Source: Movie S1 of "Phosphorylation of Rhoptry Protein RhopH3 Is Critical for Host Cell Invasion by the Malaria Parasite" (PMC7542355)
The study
The authors work on the blood stages of the human malaria parasite Plasmodium falciparum. They ask whether phosphorylation of one serine (S804) of the rhoptry protein RhopH3 matters for the parasite, by comparing the parent line 3D7 with an edited line in which this serine is replaced by alanine.

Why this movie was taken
It is the wild-type (3D7) reference for live imaging of the two lines. Synchronized, purified late-stage parasites (schizonts, which release merozoites) were mixed with fresh human red blood cells at 2% hematocrit, plated on cover glass coated with concanavalin A, and filmed at 37°C under 5% CO2. Single panel, greyscale; it appears to be transmitted light, and no fluorescent marker is mentioned. The file has 256 frames of 160 by 156 pixels. The frame interval and total duration are not stated, and no clock is printed. A red scale bar is at lower left; its length is not given.

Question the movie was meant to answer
How do wild-type parasites and the surrounding red blood cells behave over time, and does the shape or position of either change?

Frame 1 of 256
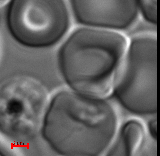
A mature schizont sits beside a crowd of potential host cells. It is the granular infected cell at the lower left, where a compact dark clump of hemozoin, the crystallised heme left from haemoglobin digestion, lies amid mottled material that is probably packed merozoites. Its envelope still appears closed and I see no clear free merozoites, so egress has probably not happened.

The neighbouring red cells are mostly smooth and haemoglobin-filled. One is a typical dimpled disc, while the central cell is angular and folded where it meets its neighbours, so bent membrane alone is not evidence of parasite attack. The cell below it has an irregular internal structure, which could be a younger parasite or a membrane fold.

From other work, a schizont ruptures abruptly. Merozoites then attach, often deform the red cell, reorient apically, discharge micronemes and rhoptries, and enter through a moving junction driven by actomyosin, usually within about a minute. The host commonly becomes spiky afterwards. RhopH3 belongs to the rhoptry RhopH complex, which is carried into the new host cell and later supports nutrient uptake; RhopH3 is also implicated in invasion. This 3D7 movie, with S804 intact, gives the baseline for judging where the alanine mutant might differ: egress, attachment, deformation or entry.

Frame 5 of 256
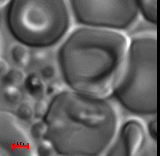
The schizont has ruptured and is scattering its merozoites. Its envelope gives way first, as rounded merozoites become distinct around the hemozoin and one already lies outside the old boundary. They then spread outward until they fill the gap between the red cells. The hemozoin, now in the residual body, is left among them and carried a short way. From other work, the kinase PKG triggers release of the protease SUB1, the vacuole membrane breaks, and SERA6 helps dismantle the host cytoskeleton. Elastic recoil of the red cell membrane then probably helps throw the parasites outward, since merozoites cannot swim.

The red cell at the lower left bulges into the vacated space, probably pushed passively.

Several merozoites now touch the lower red cell. One sits in a fresh notch in its margin, with a new pale patch just inside. This suggests adhesion and early deformation, though pressure from dispersal could also dent it. I see no entry yet. The central cell keeps its fold.

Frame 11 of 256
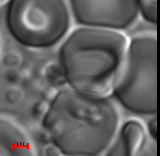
The merozoites on the lower red cell are now deforming it strongly, in the pre-entry phase of invasion. Its free margin is first scalloped around several merozoites, with the deepest dents at its lower left, then the membrane swells outward around them and finally recovers a straighter, angular edge. This repeated local flexing outlasts the burst of egress, which weakens the idea that dispersal pressure alone made the first notch. In other work, such deformation involves merozoite adhesins and actomyosin pulling on the membrane.

Merozoites still sit outside that edge, and the persistent pale patch inside could be a dimple or an overlying parasite, so I cannot call any entry. The cell's internal structure changes from a bar to a lobed form as the cell flexes, consistent with a fold though not excluding a parasite.

The central cell barely changes, even as the hemozoin-bearing residual body, probably with a merozoite beside it, drifts against its margin. Unattached merozoites shift and change focus, as expected of drifting cells.

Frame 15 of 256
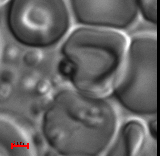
The central red cell has now become a target too: its previously smooth free margin folds inward into a deep notch around a dark body. That body first nears the edge, then presses against it, and finally sits in the pocket as a dense ring with a pale centre. Its darkness and path fit the hemozoin-bearing residual body, but inert debris would not readily indent a cell this way. A merozoite attached with it, or mistaken for it, is probably pulling on the membrane through adhesins and actomyosin. Part of the sharpening is the body coming into focus. The wrapping is not proof of a moving junction or entry.

The lower cell relaxes as its upper-left margin rounds and the nearby merozoites shift away, so some contacts were probably reversible. A mottled spot persists near its lower-left edge, still unresolved as dimple, overlying merozoite or entering parasite.

The dimple of the disc-shaped cell opens toward its lower margin, perhaps through a merozoite contact or slight tilting.

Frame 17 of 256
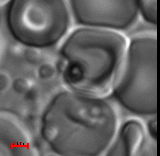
The central red cell now folds more of itself around the dark body. The body travels about half its own width further in and ends as a dark ring with a pale centre, within the cell's outline instead of in an open notch. The cell's internal crescent tightens at the same time, so the membrane is probably bending well beyond the contact site. The body's hemozoin-like density still argues against simple merozoite entry: the residual body may have slid over or under the cell edge, or been caught in the fold. A smaller body, probably a merozoite, now sits just outside beside it and could be pulling on the membrane, but I see no entry.

The lower cell's margin becomes slightly scalloped again, and the mottled spot near it resolves into a compact pale oval. An entering or overlying merozoite could explain this, as could a dimple.

The disc-shaped cell's dimple closes its ring again, so the earlier opening was transient. Free merozoites keep shifting, probably by drift.

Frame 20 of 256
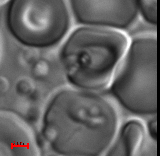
The central red cell is now folding its free margin deeply inward, a much stronger deformation than the earlier notch. One or two small bodies, probably merozoites, sit in the indented margin, while the dark body first slides slightly along the margin and then moves further in, over the cell's hollow. As it moves, the cell's internal crescent extends beneath it into an almost closed hollow, and the lower margin rounds and draws away from the cell below. Merozoite adhesion and actomyosin traction at the margin probably drive this, with the red cell's flexible spectrin skeleton letting the bend spread across the cell. In other work on this species, invading merozoites deform their target more strongly than those that fail (PMC4344246).

The dark body pales as it travels, but it keeps a dark, grainy core, no lighter than at frame 15. It is therefore still best read as the hemozoin-bearing residual body, carried into the pocket and tumbling there, while the smaller bodies at the margin are the likelier agents. I see no entry yet.

On the lower cell, the pale oval now sits in a marginal notch, favouring attachment over completed entry.

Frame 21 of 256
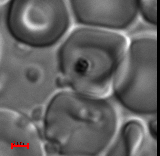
The central red cell has let go of its deep fold: its free margin runs nearly smooth again where the notch was, and its lower side spreads back against the cell below. The elastic spectrin skeleton probably drives this recovery once the pulling or pushing eases. The body over it is now very dark and compact, much denser than any free merozoite. This supports the residual-body reading: hemozoin lying on or under the cell explains it better than entry, though a hidden merozoite remains possible.

A small body, probably a merozoite, remains outside at this cell's lower-left corner. On the lower cell, the indentation now lies lower on the left margin, around a dark-rimmed body, so adhesion there continues without proven entry.

Most free merozoites have vanished from the gap in this one step, while the edges of the undisturbed cells remain about as sharp as before. Time has therefore probably been skipped, and the movie cannot say how fast the cell recovered or whether the corner merozoite is the one that sat in the fold.

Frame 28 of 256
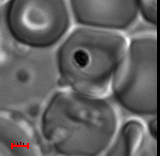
The lower red cell is still being worked on by a merozoite, and this is now the best candidate for invasion. A merozoite stays pressed at its lower-left margin. A pale patch grows just inside the contact, and in the last frame the outside body has faded while a larger pale oval fills a break in the margin. That would fit the start of entry through a moving junction, but a deep dimple with the merozoite out of focus would look the same, so the oval has to persist and seal inside to count.

The central cell keeps its recovered outline while the hemozoin-dark body makes only small shifts over it. The body pales once and darkens again without the cell bending, which favours a residual body bobbing through focus over entry.

At this cell's lower corner, one small body stays attached. A brighter one, probably another merozoite, moves past it and lodges in the cleft between the two red cells, where the lower cell finally shows a slight dent.

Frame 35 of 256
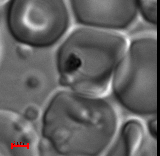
The central red cell is now the stronger invasion candidate, because the merozoite at its lower-left corner begins to sink into it. From about frame 30 a two-lobed body straddles the margin there: one lobe is still a knob outside, the other lies inside the cell's outline, and the margin between them is interrupted. By frame 33 the margin is partly visible again behind the knob, beside a bright spot, so a dimple that deepens and relaxes would also fit. The knob's outer edge meanwhile shifts inward by about a fifth of its width. Slow embedding of this kind is expected of actomyosin-driven entry through a moving junction, but the junction itself is not visible.

The lower cell's pale patch persists through repeated scalloping and ends as a rounded oval just inside the margin, with a merozoite-sized body in a notch outside it. A dimple pushed in by the outer body explains this as well as a sealed-in parasite.

The disc-shaped cell gains a small body, probably a merozoite, which settles against its lower margin and makes its dimple lopsided. Dark bodies, perhaps merozoites, lie over the edge of the lower-left cell.

The hemozoin-dark body tumbles and shifts toward the central cell's lower-left corner without bending the outline, as a loose residual body would.

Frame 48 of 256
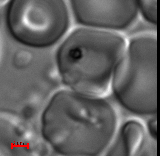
The central red cell is taking in the merozoite at its lower-left corner. The merozoite starts as a knob in a marginal recess, pulses between shallower and deeper seating, and then appears increasingly inside the corner as a rounded, mottled patch. Its outer edge moves inward by about another quarter of its width while the cell margin closes more smoothly around the outside. This gradual, one-way progress is what entry through a moving junction, driven by parasite actomyosin, should produce, but a merozoite slipping over or under the edge would look similar. A free merozoite drifts up to the same corner, and bright, defocused bodies then gather nearby, one ending against the margin, so adhesion there probably continues.

The disc-shaped cell loses its visitor: the merozoite briefly dents its lower margin, then separates, and the edge rounds again. That contact was reversible, although the dimple is uneven again at the end.

On the lower cell, the notch persists and then flattens as the pale oval blurs. This favours a dimple over a sealed-in parasite, though focus could hide one.

The hemozoin body shifts and changes density without bending the central cell, again fitting a loose residual body.

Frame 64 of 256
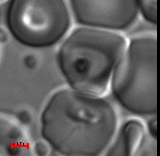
The central red cell keeps its invasion candidate for most of this interval, then loses sight of it. The rounded, mottled patch stays just inside its lower-left corner while the margin smooths over it, and the bright merozoite outside moves off the edge. That persistence modestly favours entry, though a merozoite lying over or under the cell is still possible. In the last step the patch is no longer distinct, as the hemozoin body shifts toward it and the cell's pale hollow extends around that body. The hollow and the body probably moved together, through tilting or membrane flexing, so the patch may be hidden or out of focus.

The lower cell's pale oval slides along its margin, returns briefly and disappears, so I now doubt it was a sealed-in parasite; a moving dimple or an overlying merozoite fits better. One merozoite-sized body remains against the outside of its lower-left edge.

Other merozoites drift in the gap without lasting attachment. No red cell has become spiky.

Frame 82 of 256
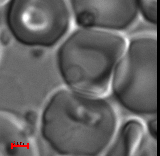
The central red cell now probably holds an invaded parasite. Its lower-left patch returns as a round, thin-rimmed body of about merozoite size or slightly larger, and it stays put from the moment the hemozoin body leaves. That suggests a merozoite sealed in a parasitophorous vacuole, its membrane derived from host lipid and probably rhoptry material, though one pressed against the cell face remains possible. Its disappearance at frame 64 was masking or focus, not loss.

The hemozoin body wanders across this cell and passes onto the neighbouring cell above without breaching either margin. This shows it was loose outside the cells, so entry is a poor explanation for the dark body of frames 15–20.

The disc-shaped cell is being engaged again: a merozoite sinks into a deep notch on its left margin, then detaches and the edge springs back. Another drifts beneath it, where the lower margin finally flattens inward, suggesting weak early deformation. Bright bodies, probably defocused merozoites, cross the lower cell and vanish, leaving no visible entry. No host cell has become spiky.

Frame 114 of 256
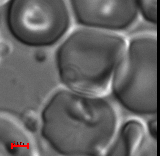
The central red cell keeps its probable parasite, and most other contacts are failing or staying superficial. The rounded body remains at the cell's lower-left corner throughout, even with the hemozoin body gone, which supports retention inside the cell. From about frame 93 a thin arc lies around it, and the corner later bulges slightly outward. The arc could be vacuole or host membrane, but also a surface fold or optical fringe, so I cannot claim ring-stage development.

The disc-shaped cell regains its round lower margin by frame 87, with the merozoite remaining just outside. That weak deformation was therefore reversible, without entry.

Merozoite-sized bodies tumble and cluster in the cleft beside the lower cell. Its margin stays shallowly notched but never engulfs them, suggesting trapping or weak adhesion. Its internal lobes merge back into a bar, favouring a flexible fold over a resident parasite.

The hemozoin body crosses the upper neighbour and leaves view, consistent with drifting debris. No cell has become spiky, so the central cell, if invaded, has kept its shape.

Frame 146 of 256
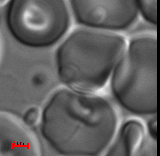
The central red cell keeps its probable parasite and is only now starting to change shape. The rounded body and its surrounding arc stay at the lower-left corner throughout, slightly fainter at the end, which supports retention inside but shows no clear ring-stage development. In the last step the cell's lower-right corner draws back, widening the gap there, and its central hollow flattens. This could be early remodelling after invasion, perhaps through ion or volume changes acting on the membrane skeleton, but elastic relaxation or tilting would look the same. No spikes are visible.

A free body, probably the merozoite that lingered below the disc-shaped cell, drifts down to the central cell's left margin, then backs off without denting it. Another tumbles over the upper neighbour without clear entry, so merozoites are still making contact without productive attachment.

The lower cell's internal bar bends into a hook and a thin crease sharpens, again favouring a flexible fold. The body in its cleft remains outside.

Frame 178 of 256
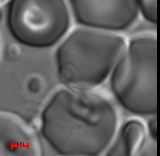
The central red cell still holds its probable parasite and goes on changing shape. The rounded body and its arc keep their place and size at the lower-left corner throughout, which again fits retention inside, with no visible development into a ring.

This cell's lower-right corner retreats steadily through the whole interval, by about a tenth of its distance from the cell's centre, and does not spring back. Such slow, one-way withdrawal is compatible with early volume loss or membrane-skeleton change after invasion. The lower cell's upper margin pales near the end and its internal hook becomes more lobed, extending toward the contact between them, so release of that contact or mutual flexing could contribute. No spikes have formed. The lower cell's thin crease fades to a spot, as a shallow, flexible fold might.

The remaining merozoites appear unproductive. One drifts to the lower cell's left margin by frame 167, then backs away without denting it. The body over the upper neighbour leaves view without a trace of entry. The body in the cleft changes from dark-rimmed to bright and double, probably tumbling or shifting focus, but stays outside.

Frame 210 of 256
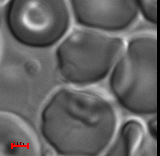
The central red cell is changing shape further while its probable parasite stays in place. Its lower-right corner keeps retreating, and from about frame 193 to 202 its lower margin also rounds up and withdraws from the cell below, ending the overlap between them. By the last frame its upper margin has sunk slightly inward and its lower-left corner is irregular. The continued withdrawal supports a post-invasion host response, which in other work is a period of dehydration and shrinkage thought to follow rhoptry discharge (PMC8184214). Loss of contact or tilting could still contribute, and there are no clear spikes. The body and its arc fade at the end, probably through tilting or focus, and show no ring-stage development.

Free merozoites still make only brief contacts. One touches the central cell's lower-left corner near frame 183, beside the lodged body, and leaves. A dark one approaches the same cell's left side, briefly accompanies a flattening of the disc-shaped cell's lower margin, then drifts off. A bright body lodges between these two cells and then overlies the central cell's upper-left corner without evident entry. The body in the lower cell's cleft slides away, so it was trapped or weakly attached; the small notch persists without it.

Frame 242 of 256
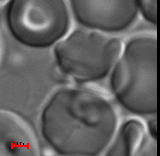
The central red cell is now crenating, the clearest sign yet of a host response to invasion. Knobs and notches build up gradually along its upper margin, sharpest by frame 242, while its corners draw out and its lower side pulls in. The neighbours stay largely smooth, so a change in the shared medium is unlikely. In other work, echinocytosis follows entry and is linked to calcium influx, ion and water loss, and membrane-skeleton changes. This favours a host response over the simple tilting I allowed at frame 210, although contact with a merozoite might also trigger it.

A faint rounded body emerges outside the lower-left corner from about frame 221 and becomes clearer as the margin recedes. It could be a membrane bleb, an attached merozoite, or the supposed internal parasite, now displaced or never fully inside. The internal arc flattens into a crease, so the parasite's position is less certain than I said.

A free merozoite touches the disc-shaped cell near frame 226, then drifts off without entry.

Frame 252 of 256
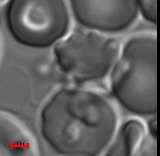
The central red cell is crenating further. Its upper margin breaks into more closely set knobs, the right-hand lobe shrinks to a small pale-centred bump from about frame 249, and the lower-right side pulls away, widening the gap to its neighbours. The steady progression, with no spring-back, fits sustained ion and water loss and membrane-skeleton change better than the elastic flexing seen early on. The dark lower-left corner and faint outside body persist, so whether a parasite is sealed inside remains unresolved.

A bright, blurred body, probably a merozoite, travels from outside the lower cell's lower-left edge to the middle of its face by about frame 249. The cell's margin does not bend, so it is probably gliding over the surface by drift, not entering. Another nears the central cell's left side without denting it.

The right neighbour's pale fold gains a bright knob facing the shrinking cell, perhaps a refolded membrane or an overlying merozoite; its outer contour stays smooth.

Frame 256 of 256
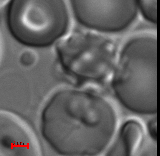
The central red cell is now a full echinocyte, with bright, spike-like projections across its face as well as knobs along its margin. It holds its shape through frame 255, then takes on this form in a single step. Free bodies jump or vanish at the same moment while the edges of the undisturbed cells stay equally sharp, so skipped time probably makes gradual crenation look sudden. Its neighbours stay smooth, again pointing to a local cause, probably rhoptry discharge with calcium influx and potassium and water loss after merozoite attack. The spikes hide the lower-left corner, so retention of a parasite remains unproven.

The body over the lower cell disappears, leaving the margin unbent and no visible parasite: surface contact, not entry. A round, merozoite-sized body remains free below the disc-shaped cell. The right neighbour's pale fold largely flattens where the spiky cell faces it, so it was probably a flexible membrane fold.

Overall, this wild-type sequence links egress, strong deformation and the embedding of a merozoite to late crenation of the same cell. That order fits invasion, although the junction itself was never resolved.

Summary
A *Plasmodium falciparum* schizont releases merozoites, which must attach to, deform and enter new red cells. At frame 1 the infected cell is still closed around its hemozoin. By frame 5 it has ruptured, and merozoites have reached neighbouring cells. The lower red cell flexes around several of them (frames 5–35). The central cell folds deeply by frame 20, probably through merozoite adhesion and actomyosin traction, and is smooth again at frame 21, where time seems to have been skipped. The dark body in that fold was probably loose hemozoin, since it later wandered off.

A merozoite then sinks into the central cell's lower-left corner. A body straddles the margin at about frames 30–32, its outer edge moves steadily inward, and the margin is flush by about frame 56. A round body stays there until about frame 210, apart from brief masking. That makes entry likely, but does not prove it. The cell's lower-right corner retreats from about frame 140 and its lower margin from about frame 193. It becomes knobbed from about frame 219 and is a spiky echinocyte at frame 256. In other work, this dehydration and shrinkage is attributed to rhoptry discharge (PMC8184214).

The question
The movie answers the question partly. Both partners change. Parasites disperse at egress (frames 1–5), contact several red cells, and either detach or, in one case, embed and seem to stay (frames 30–210). Red cells bend strongly but reversibly early on (frames 5–35). The central cell later withdraws, shrinks and crenates (frames 140–256): its outline area falls by about 8% between frames 214 and 244, while two measured neighbours do not shrink.

This fits wild-type invasion with an intact RhopH3 S804. Entry itself was not resolved: no moving junction is visible, the internal body became ambiguous from about frame 221, and no ring form appeared. One schizont, an unknown frame interval and no mutant here mean the movie cannot show what S804 does.

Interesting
1. The cell folded most deeply was the only one to crenate. The lower and disc-shaped cells were indented repeatedly but more locally, and never became spiky. In other work, invading merozoites deform their targets more strongly, and blocking RH5–basigin binding nearly abolishes crenation, whereas the R1 peptide allows it without entry (PMC4344246). Crenation here may therefore report rhoptry discharge more than entry. Moderately sure. Test: image host calcium while blocking RH5–basigin binding, or junction formation with R1.

2. The delay before crenation looks proportionate. Embedding takes roughly 25 frames (30–56); withdrawal begins about 85 frames later and knobs about 160 frames later, so three to six times the embedding. Published mean times across four lines including 3D7 are 10–11 seconds for entry and 31–38 seconds from its end to crenation (PMC4344246), about threefold. Low confidence, because frame intervals may vary. Test: time-stamped imaging with fluorescent merozoites and a host-membrane dye.

3. A round body emerged outside the central cell's corner from about frame 221, as the internal one became unclear. It could mean failed retention of the parasite, a membrane bleb or a second merozoite. Low confidence. Test: three-dimensional imaging with a parasite reporter and a vacuole marker, comparing expulsion rates in 3D7 and the S804 alanine line.

